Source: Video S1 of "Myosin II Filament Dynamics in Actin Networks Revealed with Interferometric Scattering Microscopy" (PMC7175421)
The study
The authors rebuild a minimal actin and myosin II network from purified proteins on an artificial lipid membrane supported by glass, and follow single filaments without labels using interferometric scattering (iSCAT) microscopy.

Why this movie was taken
It records the preparation step that comes before any protein is added. Small unilamellar lipid vesicles (98% DOPC, 2% nickel-carrying DGS-NTA) are used in a buffer-filled open chamber on a cleaned glass coverslip, to prepare a supported lipid bilayer. There are no cells and no fluorescent markers. A 445-nm laser scans the sample, and the camera records interference between light reflected at the glass-water interface and light scattered by objects near it. In this paper scattering objects have negative contrast, so they look dark; roughness of the cover glass also contributes to the background pattern. Single panel; the printed clock runs from 0 to 124 s, about 2 s per frame. Scale bar 2 µm.

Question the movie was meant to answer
What happens at the glass surface over time in the presence of the vesicles, and is a uniform, continuous bilayer obtained?

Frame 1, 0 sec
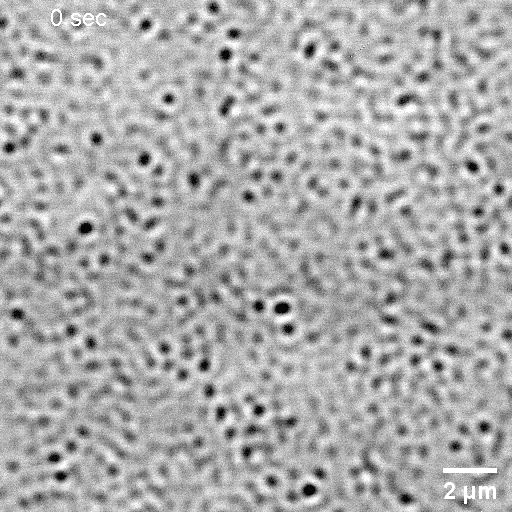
The system is a model membrane in the making: small vesicles of DOPC, a fluid, zwitterionic lipid, with a trace of nickel-chelating DGS-NTA that can later hold His-tagged proteins linking actin to the membrane. On clean, hydrophilic glass, such vesicles are known to adsorb first, then rupture into bilayer patches at a critical coverage. The patches' energetically costly edges then open neighbouring vesicles until the patches merge into one sheet (PMC2680641), separated from the glass by a thin water layer. The movie asks whether that sequence runs to completion here, since holes or unruptured vesicles would disturb the actin and myosin filaments added later.

At time zero the surface shows no sign of a spreading membrane: no patch edge or step in contrast divides the field. Scattered dark, diffraction-limited spots, some much stronger than others, sit among a dense, weaker mottling. The strongest spots could be vesicles already adsorbed, with larger ones scattering more, or fixed glass features and debris. The mottling could be nanometre-scale glass roughness, or many small vesicles whose interference rings overlap. One frame cannot separate these; glass features should persist, whereas vesicles should arrive, and vanish or fade when they rupture. The glass may therefore be bare or already partly vesicle-covered, but it carries no recognisable bilayer.

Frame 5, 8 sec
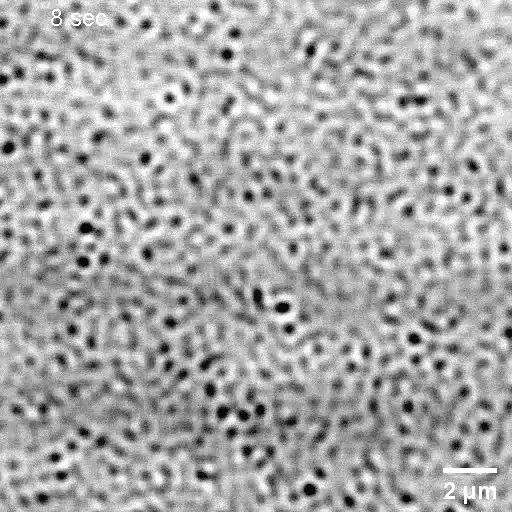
Vesicles are now landing on the glass in numbers and sticking. Roughly forty clear new scatterers appear at scattered sites within 8 s, including one next to the strong spot at the left by 2 s, one within the lower central cluster by 4 s, and another about 3 µm above that cluster by 6 s. Essentially all hold their position into the following frame, as expected if diffusion delivers vesicles from the buffer and adhesion to hydrophilic glass pins them. Their point-like, lasting contrast suggests that most remain intact, perhaps flattened, rather than opening on contact.

Loss is much rarer: only a few spots go, including two neighbours near the left edge that disappear together between 4 and 6 s, through either rupture or detachment, and no spreading patch marks which. Many of the original spots persist, which fits glass features but also vesicles attached before recording. No membrane edge is visible; the broad shading varies from frame to frame and is probably not bilayer. Arrival clearly outpaces loss, so vesicle coverage is building up.

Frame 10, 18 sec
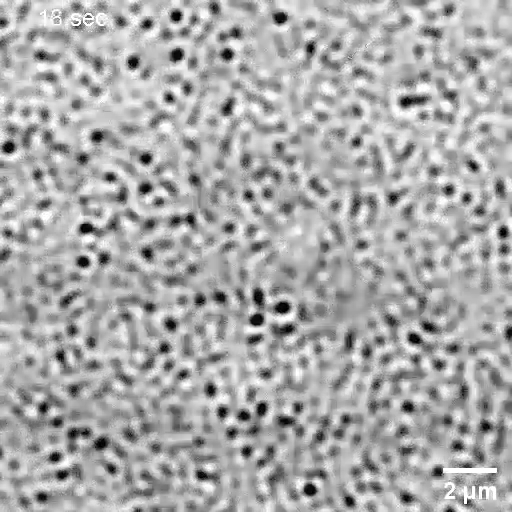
Vesicle adsorption continues, and the membrane is still building up as separate particles. By 10 s a strong scatterer has attached beside the central pair and another near the upper edge, and both stay put through 18 s. At 18 s three more strong ones appear in the upper part of the field. Irregular, scattered arrivals fit random delivery by diffusion. Because these newcomers match the strongest original spots, some of those originals could also be vesicles, with the strongest signals probably coming from larger vesicles or small aggregates.

Two neighbouring spots at the left edge vanish during the interval, so some attachments end in detachment or rupture, which these frames cannot tell apart. No spreading edge is visible; the softened mottling right of centre is too affected by compression to count as bilayer. On silica, vesicles often stay intact until coverage reaches a critical density, when crowding and adhesion trigger rupture. This surface is probably still below that threshold.

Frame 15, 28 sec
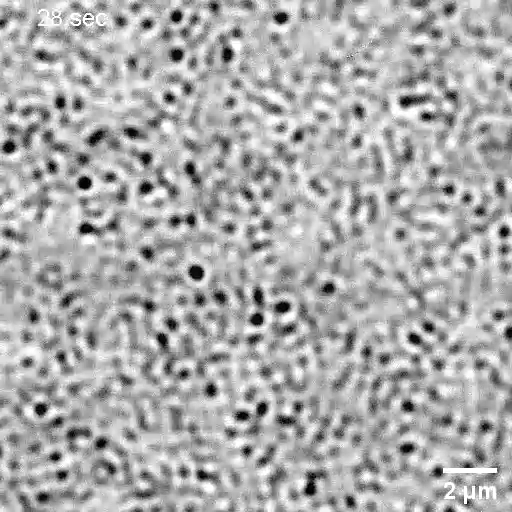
Vesicles keep adsorbing, but arrivals now outnumber clear losses only narrowly. A strong scatterer lands in the left half by 20 s and others follow at 22 s. Near the lower left, a spot already attached at 8 s abruptly strengthens at 22 s, probably because a second vesicle landed within the same diffraction-limited spot. Two more attach near the centre by 26 s. One of these is among the strongest in the field, probably a large vesicle or an aggregate. A strong particle also lands at upper left at 28 s. The earlier arrivals hold position through 28 s, so adhesion is effectively pinning them.

Turnover is also clearer. One of a left-hand pair disappears between 22 and 24 s and its nearest neighbour by 28 s, and a strong upper-left spot loses most of its signal between 26 and 28 s. Such abrupt losses of previously stable particles, two of which landed during the recording, point to vesicles rather than glass features, and could be rupture or detachment. The lack of a visible patch does not exclude rupture: a 100-nm vesicle would yield a disc only about 200 nm across, near the diffraction limit and weakly scattering. Isolated ruptures may therefore be hidden, but no advancing membrane front has formed.

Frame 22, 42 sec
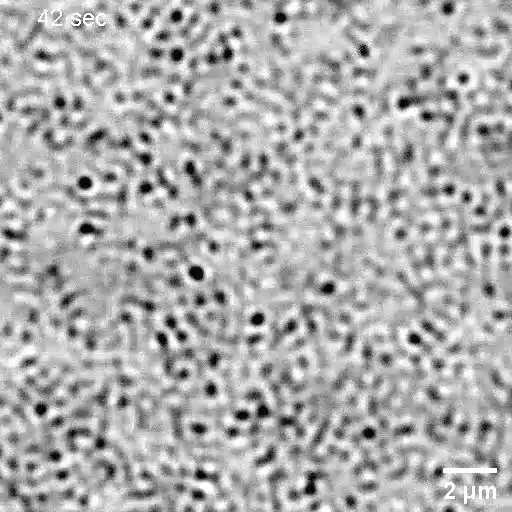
Vesicle turnover is becoming more balanced, and a first small clearing opens. At the left, between the middle and the edge, the stepwise losses that began at 24 s continue with a neighbour by 32 s. By 34 s the surface there is the smoothest in the field, over a patch one to a few micrometres across, and it stays so. Loss of neighbours followed by lasting smoothness would fit vesicles opening into a first bilayer patch, although no edge is resolved and detachment would look alike.

New vesicles still land and stick. By 36 s they have attached near the lower centre, at the lower right and at the upper right, and each holds its place; another lands near the upper edge at 42 s. Against this, two strong particles at the lower right are lost by 36 s, and one at the left edge between 38 and 40 s.

Near the centre, one member of a tight group vanishes by 40 s and its neighbour by 42 s, while the third remains. Close timing would fit one ruptured vesicle's exposed edge destabilising the next, but independent rupture or detachment would look the same, and no cleared zone surrounds them. Any bilayer is therefore probably still in small, separate patches.

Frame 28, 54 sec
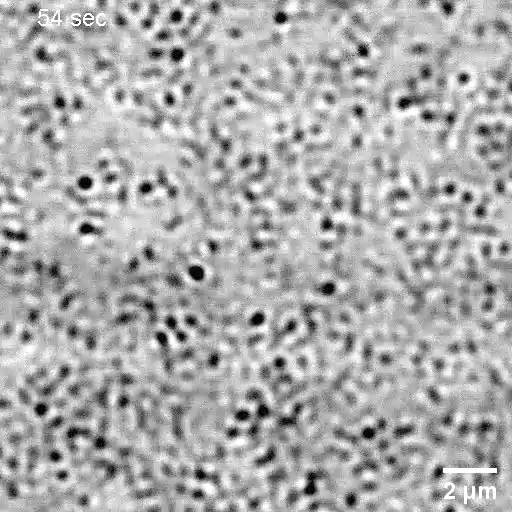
The balance has tipped: clear losses outnumber arrivals more than two to one, probably because rupture is becoming cooperative. Left of centre in the upper half, a group of neighbouring vesicles vanishes together between 42 and 44 s, leaving a second smooth zone about 2 µm across, above the one already open at the left. Particles bordering it go later: one of a pair below by 50 s, and two more, on opposite sides, between 52 and 54 s.

Over this period the vesicles that disappear lie closer together than chance would place them. That favours cooperative rupture, in which a bilayer patch or crowding opens neighbours; independent detachment would be less likely to cluster this way. The patch itself is not resolved. Weaker mottling also fades inside the zone, so much of it was probably small vesicles or their interference rings instead of glass roughness, although compression may exaggerate the smoothness.

Isolated losses occur elsewhere, and a vesicle that landed beside the strongest central particle by 44 s is gone by 54 s. Arrivals continue, but many strong scatterers remain, so the surface is not yet uniform.

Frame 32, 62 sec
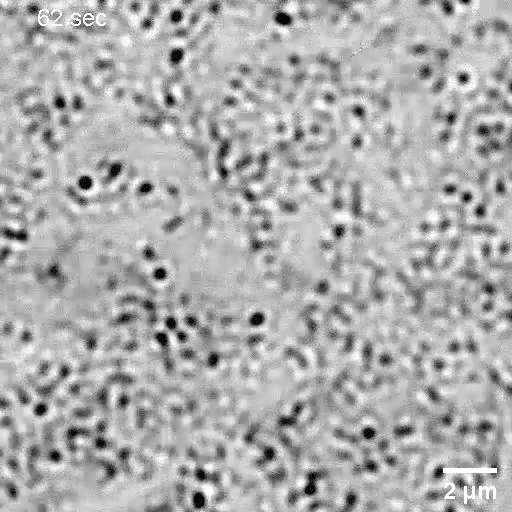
Vesicle loss now surges to about three times the rate of attachment, and the membrane appears to be spreading by cooperative rupture. The cleared zones left of centre lengthen to several micrometres and approach each other, reaching toward the centre. At their margin, the strongest central vesicle or aggregate vanishes between 58 and 60 s, and a smaller neighbour follows by 62 s. Mottling is still absent there at 60 s, when fine camera noise is well preserved, so the smoothness is not just compression.

Other losses cluster too. The lower central group disappears stepwise, one strong member by 58 s and another by 60 s, while two strong scatterers at upper right go by 60 and 62 s, leaving smoother areas. Separate clearings suggest several nucleation sites.

Adsorption continues: vesicles land within or beside the main zones by 58 s and persist to 62 s. Dense mottling covers roughly nine-tenths of the field, so the bilayer is still incomplete.

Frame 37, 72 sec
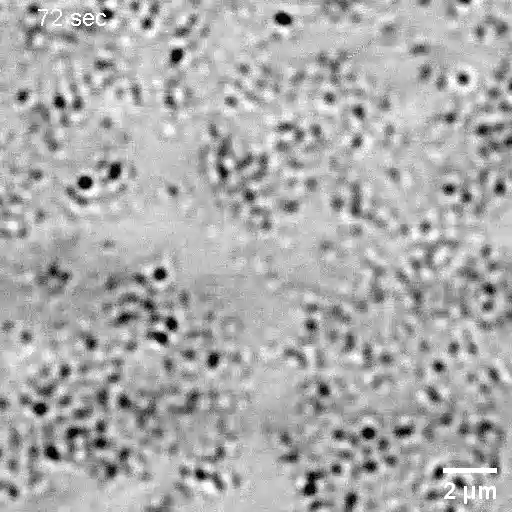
Separate cleared patches now join, probably as ruptured vesicles merge into wider bilayer. The main smooth zone extends through the centre and connects downward with the lower-central clearing, leaving vesicle-rich islands between the branches. About a fifth of the field is now smooth.

Several losses widen this path. Two vesicles within or beside the zone go by 64 and 66 s, and a strong lower-central one by 66 s. The large particle below the centre goes by 68 s. The tight cluster next to it loses one member by 70 s and another by 72 s, when a left-edge pair and a pair at the edge of the lower-right island also disappear. On silica, edge-induced rupture is known to drive most patch growth (PMC2680641), and the joining patches fit it. However, particles are also lost inside the islands, with no clear overall preference for the margins, and the edge is unresolved, so edge-driven opening is plausible but not shown.

Vesicles still attach, including one at upper left by 70 s and one below the centre by 68 s, but fewer new ones now hold their place. A strong pair persists within the smooth zone; both members landed during the recording, at 20 and 58 s, so they are unruptured vesicles or aggregates, not glass defects. Dense mottling at lower left and right suggests that the bilayer is still incomplete.

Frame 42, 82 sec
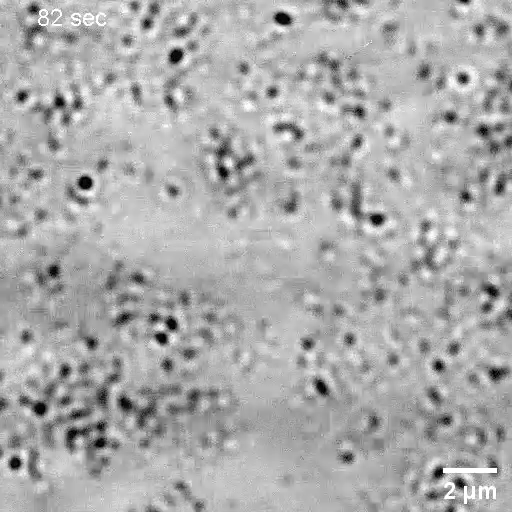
The bilayer is probably still expanding, consuming the vesicle-rich islands between patches; about a third of the field is now smooth. The lower-right island, dense at 72 s, breaks down piecemeal: an elongated particle goes by 74 s, a strong lower pair by 78 s, more neighbours follow, and its strongest scatterer holds until 80 s but is gone at 82 s. The smooth zone now runs from the lower centre well into that region. Two strong vesicles bordering the central channel disappear by 76 s, as does a separate cluster near the lower edge. Weaker mottling thins alongside them, so much of it was probably vesicles rather than glass roughness.

One member of the pair in the left smooth zone, which had landed at 58 s, vanishes by 80 s; it was probably a vesicle or aggregate that ruptured late or detached. Its partner remains.

Adsorption has not stopped: strong particles attach right of centre by 78 s and at lower left by 80 s. Most other newcomers are gone within a frame or so, as expected if less bare glass is left to hold them. The lower-left island stays dense, so the bilayer is still incomplete.

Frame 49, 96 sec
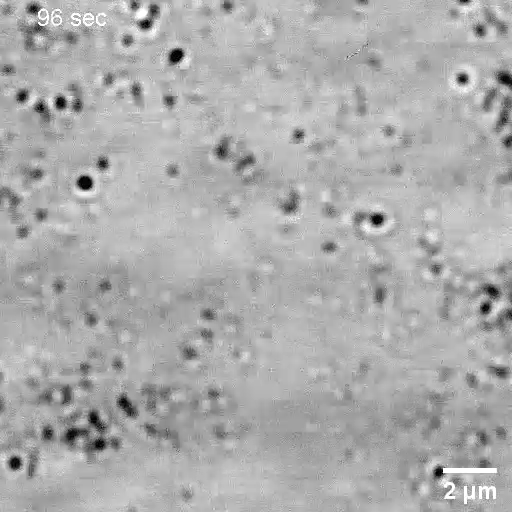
The bilayer is probably closing over most of the glass as the remaining vesicle-rich islands shrink; about two-thirds of the field is smooth by 96 s. The lower-left island loses its strong upper pair and a strong left member by 86 s. Its upper half then thins over the following frames and its right arm fades by 96 s, leaving a compact core. The upper central cluster holds until 86 s, then largely collapses by 88 s, whereas the cluster to its upper right survives to 94 s and is almost gone at 96 s. This staggered, island-by-island loss fits edges reaching each group at different times, although each island could also rupture on its own.

Vesicles still reach the surface, and a few attach, including two beside the lower-left core by 92 s, so depletion of free vesicles does not explain the clearing. Fewer now stay, however, which fits a shrinking area of bare glass. The strong particles persisting in cleared areas mostly landed during the recording, so they are unruptured vesicles or aggregates rather than glass defects. With so much of the original mottling now gone, the surface was probably already vesicle-covered at time zero.

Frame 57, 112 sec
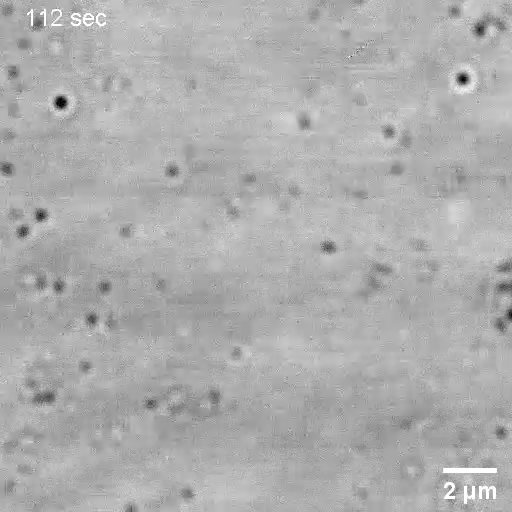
The bilayer has probably closed over nearly all of the visible glass, as the last vesicle-rich islands collapse. The lower-left core is still dense at 98 s but nearly all its strong particles vanish together by 100 s, an abruptness that favours cooperative rupture over independent detachment. The last of the right-edge pair is gone by 102 s. Strong, long-lived scatterers follow, one at left and one right of centre by 104 s, the upper-left group by 106 s and the lower-left particle by 112 s. The left, right-of-centre and lower-left ones had landed at 20, 78 and 80 s, so they were late-rupturing or detaching vesicles or aggregates, not glass features.

The loss of firm sticking, already under way, is now almost complete: spots keep appearing, but nearly all have left their site by the next frame, including one near the centre at 106 s and one beside the persistent upper-left particle at 110 s. In the first half-minute nearly all newcomers stayed. Such short stays fit vesicles meeting finished zwitterionic bilayer, to which they adhere weakly, instead of bare glass.

Two strong scatterers remain, both of which landed during the recording, perhaps trapped vesicles or debris. Many weak spots keep fixed positions and are likelier glass roughness beneath the membrane. Uniform contrast supports continuity but cannot exclude nanoscale holes or demonstrate fluidity.

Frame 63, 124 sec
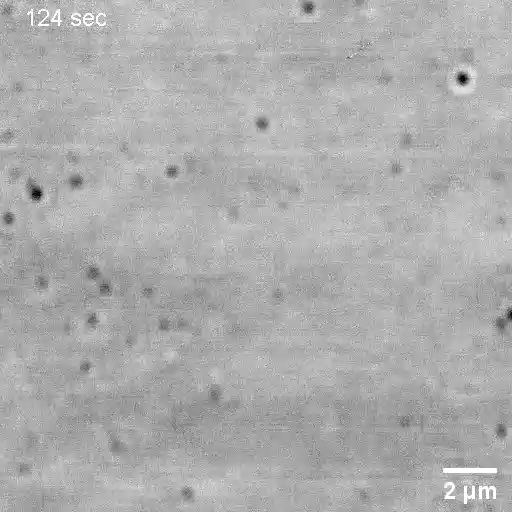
The bilayer is probably near completion, with late-removing vesicles disappearing and newcomers failing to stick firmly. Long-pinned particles go in turn: an upper-right cluster by 116 s, the left-hand and lower-left pairs by 118 s, one right of centre in the upper half by 120 s and the central one by 124 s. The surface between them stays smooth at 120 s, when fine camera noise is preserved, and over nine-tenths of the field is now free of dense mottling.

Fresh spots at left and along the upper edge change position from frame to frame. One at left could be a single vesicle shifting about 1 µm between 118 and 120 s and 0.3 µm more by 122 s, as expected if it drifts weakly held over zwitterionic membrane, although separate brief visits would look similar. The strong upper-left particle, which landed at 28 s and stayed fixed until 122 s, is gone at 124 s, while a slightly weaker one appears about 3.7 µm away. It may have come loose and moved, but a single frame cannot show that the two are the same.

The other strong scatterer and several weak spots stay fixed. The result looks largely uniform but not defect-free, and its continuity and fluidity still need an independent test, such as fluorescence recovery.

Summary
Zwitterionic lipid vesicles adhere to hydrophilic glass, and adhesion stress, crowding and exposed bilayer edges are known to make them rupture and fuse into a sheet (PMC2680641). At 0 s the glass was probably already partly vesicle-covered, because nearly all of the mottling present then later disappeared. From 0 to about 28 s vesicles landed and stayed pinned, roughly forty in the first 8 s, and coverage rose. Between about 30 and 42 s losses nearly balanced arrivals, and a first smooth patch opened at the left by 34 s after neighbours there had gone one after another. At 42–44 s a second group vanished together, leaving a zone about 2 µm across. Losses peaked at 56–62 s; by then there were several clearings, and by 72 s they were joining. Vesicle-rich islands shrank from 82 s, and the last large one collapsed at 98–100 s. Vesicles kept reaching the surface, so the supply had not run out, but they stayed less and less often: nearly all newcomers held their place in the first 28 s, and almost none after 98 s. By 124 s over nine-tenths of the field was smooth. Bilayer edges were never resolved, so rupture is inferred.

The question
Vesicles accumulate on the glass, then disappear in spreading, merging zones, leaving a nearly uniform surface. The movie answers the first half clearly. The 0 and 28 s frames show accumulation, 34–82 s clearing and merging, and 96–124 s near-completion. It answers the second half only partly. Uniform contrast at 124 s, with new vesicles still arriving but rarely sticking, strongly favours a bilayer covering most of the field. Wholesale detachment would leave bare glass, which should keep capturing vesicles. However, a few scatterers remain, and this contrast cannot exclude nanoscale holes or prove lipid mobility. Continuity and fluidity need a separate test, such as fluorescence recovery.

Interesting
Clearing begins at several sites and its margins advance on average at only about 0.02–0.05 µm/s after 64 s. A bilayer front on planar silica advanced at 1.4 µm/s in another study (PMC11869362). Early losses cluster more than chance predicts, but later ones show little or no preference for the margins of cleared zones. Growth here may therefore be many small ruptures merging, limited by vesicle coverage or supply, rather than one edge-driven front. I am fairly confident of the slow rate, less so of the cause. Varying vesicle concentration or size, with labelled lipid to reveal the edges, would test it.

The strong upper-right scatterer lands at 36 s and stays fixed to 124 s. It is therefore not a glass defect. It may be a trapped vesicle, an aggregate or debris. I am confident of its arrival, but unsure what it is. Lipid and content dyes would distinguish these, and rinsing would test how firmly it is held.

The fraction of newcomers still in place one frame later falls gradually as the surface clears, while newcomers keep appearing. Vesicle dwell time might therefore report local membrane completion. I am fairly confident of the trend, but weak newcomers are easier to see once the field is clear, and separate brief visits can mimic motion. Faster imaging with tracking, adding labelled vesicles to a finished bilayer and to bare glass, would test this.

